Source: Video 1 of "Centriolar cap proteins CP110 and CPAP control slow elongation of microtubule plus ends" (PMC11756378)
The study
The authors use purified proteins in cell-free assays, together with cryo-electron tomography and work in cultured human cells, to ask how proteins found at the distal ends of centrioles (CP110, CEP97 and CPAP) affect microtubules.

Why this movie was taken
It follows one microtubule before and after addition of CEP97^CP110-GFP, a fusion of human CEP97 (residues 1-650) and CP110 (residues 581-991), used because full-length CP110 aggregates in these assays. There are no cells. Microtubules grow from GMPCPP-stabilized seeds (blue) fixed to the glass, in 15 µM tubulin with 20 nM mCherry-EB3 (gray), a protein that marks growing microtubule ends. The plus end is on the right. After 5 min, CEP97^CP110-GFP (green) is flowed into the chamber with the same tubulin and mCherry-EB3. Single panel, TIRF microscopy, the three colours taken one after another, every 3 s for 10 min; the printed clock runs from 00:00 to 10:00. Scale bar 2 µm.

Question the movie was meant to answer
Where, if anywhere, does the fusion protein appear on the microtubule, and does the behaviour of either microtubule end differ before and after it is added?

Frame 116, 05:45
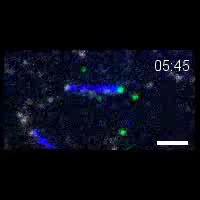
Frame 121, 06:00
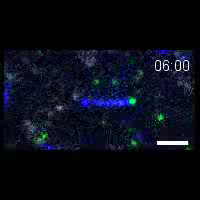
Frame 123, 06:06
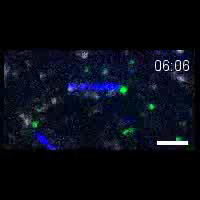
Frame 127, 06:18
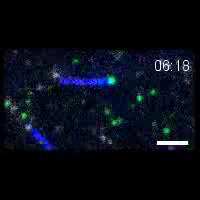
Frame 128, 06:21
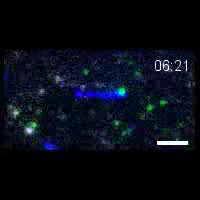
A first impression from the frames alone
CEP97^CP110-GFP binds the plus tip once and abolishes its growth for the rest of the movie. Seen: in the baseline this end collapsed to the seed and restarted within about 9 to 15 s each time. Once a compact fusion-protein spot sits on the tip at 05:45, no EB3 comet or lattice forms beyond it through 10:00 (4 min 15 s). The minus end of the same microtubule regrows from 08:33, so tubulin and EB3 are still competent. Inference: the protein occupies or distorts the surface where tubulin adds at plus ends, acting as a local cap and not by sequestering tubulin. This would fit a role in limiting growth at centriole distal ends, but the movie has no cells to show that.

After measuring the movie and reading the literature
A centriole protein caps one microtubule plus end
In this cell-free movie, one microtubule end that kept regrowing from its seed stopped growing when a CP110-containing fusion protein appeared on it and stayed stopped to the end of the movie, a result the source paper already reports with this same movie.

What cannot be tested comes first. The movie shows one measurable plus end and one binding event. It has no buffer-only exchange, no washout, and no spot-free plus end of known polarity after the exchange. The movie therefore shows coincidence, not cause.

That coincidence is clear. Before the exchange the end went through five growth cycles at about 2.4-3.8 um/min. In 4 of 4 catastrophes followed by regrowth, the seed was bare for only about 9-15 s. The fifth cycle ended at 05:30, and a green spot sat on the bare seed end at 05:45. From then to 10:00, 0 of 86 frames had a comet beyond the seed, against 94 of 111 before. Green stayed confined to the plus end. From 07:00 the spot moved with dots on the glass, leaving no more than about 10 nm/min of growth. In Video 3, with CPAP, a spot-bearing end advanced about 0.5 um while a glass dot stayed still, so the same kind of measurement does detect slow growth.

Some results weaken the reading. The minus end was idle until about 08:36, so for nearly three minutes neither end of this filament grew. Both trackable neighbouring ends carried moving comets from 06:48, but their polarity is unknown and the left one is slow enough to be a minus end. Green is saturated, so 'binds once' is not shown. In the paper, lower doses leave many ends growing or only pausing, and some ends with the fusion present and no CPAP have growth rates above zero (Fig. 6H).

A local cap is the best explanation, resting on the paper's larger counts: blocking rises with dose, few molecules suffice and they do not turn over, and CEP97 alone does not bind. The reader's mechanism is only half right. Sequestration is unlikely, but occupation of the surface where tubulin adds is argued against by the DARPin test and by luminal caps. Tip distortion has partial support: flares are shorter on capped dynamic ends and on seeds without tubulin, but not on seeds in 3 uM tubulin. None of this is visible in the movie.

Nothing here is new. The video legend and Results state the result, and Figs 1, 2, 3, 6, 7, S1 and S3 extend it. The nearest independent paper describes the same behaviour for CEP104. What remains is the arrival of the spot on a bare seed end shortly after a catastrophe: one event, of low interest.

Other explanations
1) Flow or exchange stopped this end (tubulin, EB3, temperature, focus). For: spot and exchange coincide; the own minus end was also idle until 08:36; no spot-free plus end to compare. Against: comets on 2 of 2 trackable neighbours from 06:48 and own minus-end regrowth from 08:36; the end stays blocked after imaging recovers. About 4%. 2) A small fusion aggregate or glass-bound particle obstructs this end. For: many static green dots on the glass; large structures in some cryo-ET samples. Against: paper's plus-end specificity over many ends. About 3%, and it would still be a cap of a kind. 3) Tubulin sequestration. Against: the minus end and neighbours grow; few molecules per tip. Under 1%. 4) Slow growth under the cap, as some ends in Fig. 6H. Against for this end: no more than about 10 nm/min from 07:00 to 10:00; slower growth is not excluded. 5) Codec or registration hides comets. Against: the same measure finds 94 of 111 baseline frames and comets elsewhere afterwards. Under 1%.

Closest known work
PMC11756378 (source, opened): the same movie and claim, with many more ends; nothing is left as new except seconds-scale timing at one end. PMC12170345 (opened at passages): nearest independent paper. CEP104 blocks plus ends, about 5-6 molecules suffice with EB3, no exchange in FRAP, no regrowth for the rest of the experiment; it likens its luminal corks to CP110 plugs. Differs in protein and in EB3 help. PMC4912634 (not opened, abstract only): CPAP PN2-3 caps the exposed beta-tubulin surface. PMC11588424 (not opened, opening only): a plus-end capping DARPin.

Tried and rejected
Tip creep: +0.8 px against the seed pattern disagreed with the glass dots, which shift by the same amount; taken as drift, though the disagreement sets the error. Spot-free plus-end control: 2 neighbours tracked, polarity not established, and the third lies under the clock, so it failed as a control. Stepwise loading or loss: green saturated. Residual EB3 at the blocked tip: red 45-107 at the spot is not separable from bleed of a saturated spot. First registration failed on some flow frames and was redone. In my first draft I gave neighbour comets from 06:20 and minus regrowth from 08:40 at 1.5 um/min; measured values are 06:48, 08:36 and about 1.2 um/min.

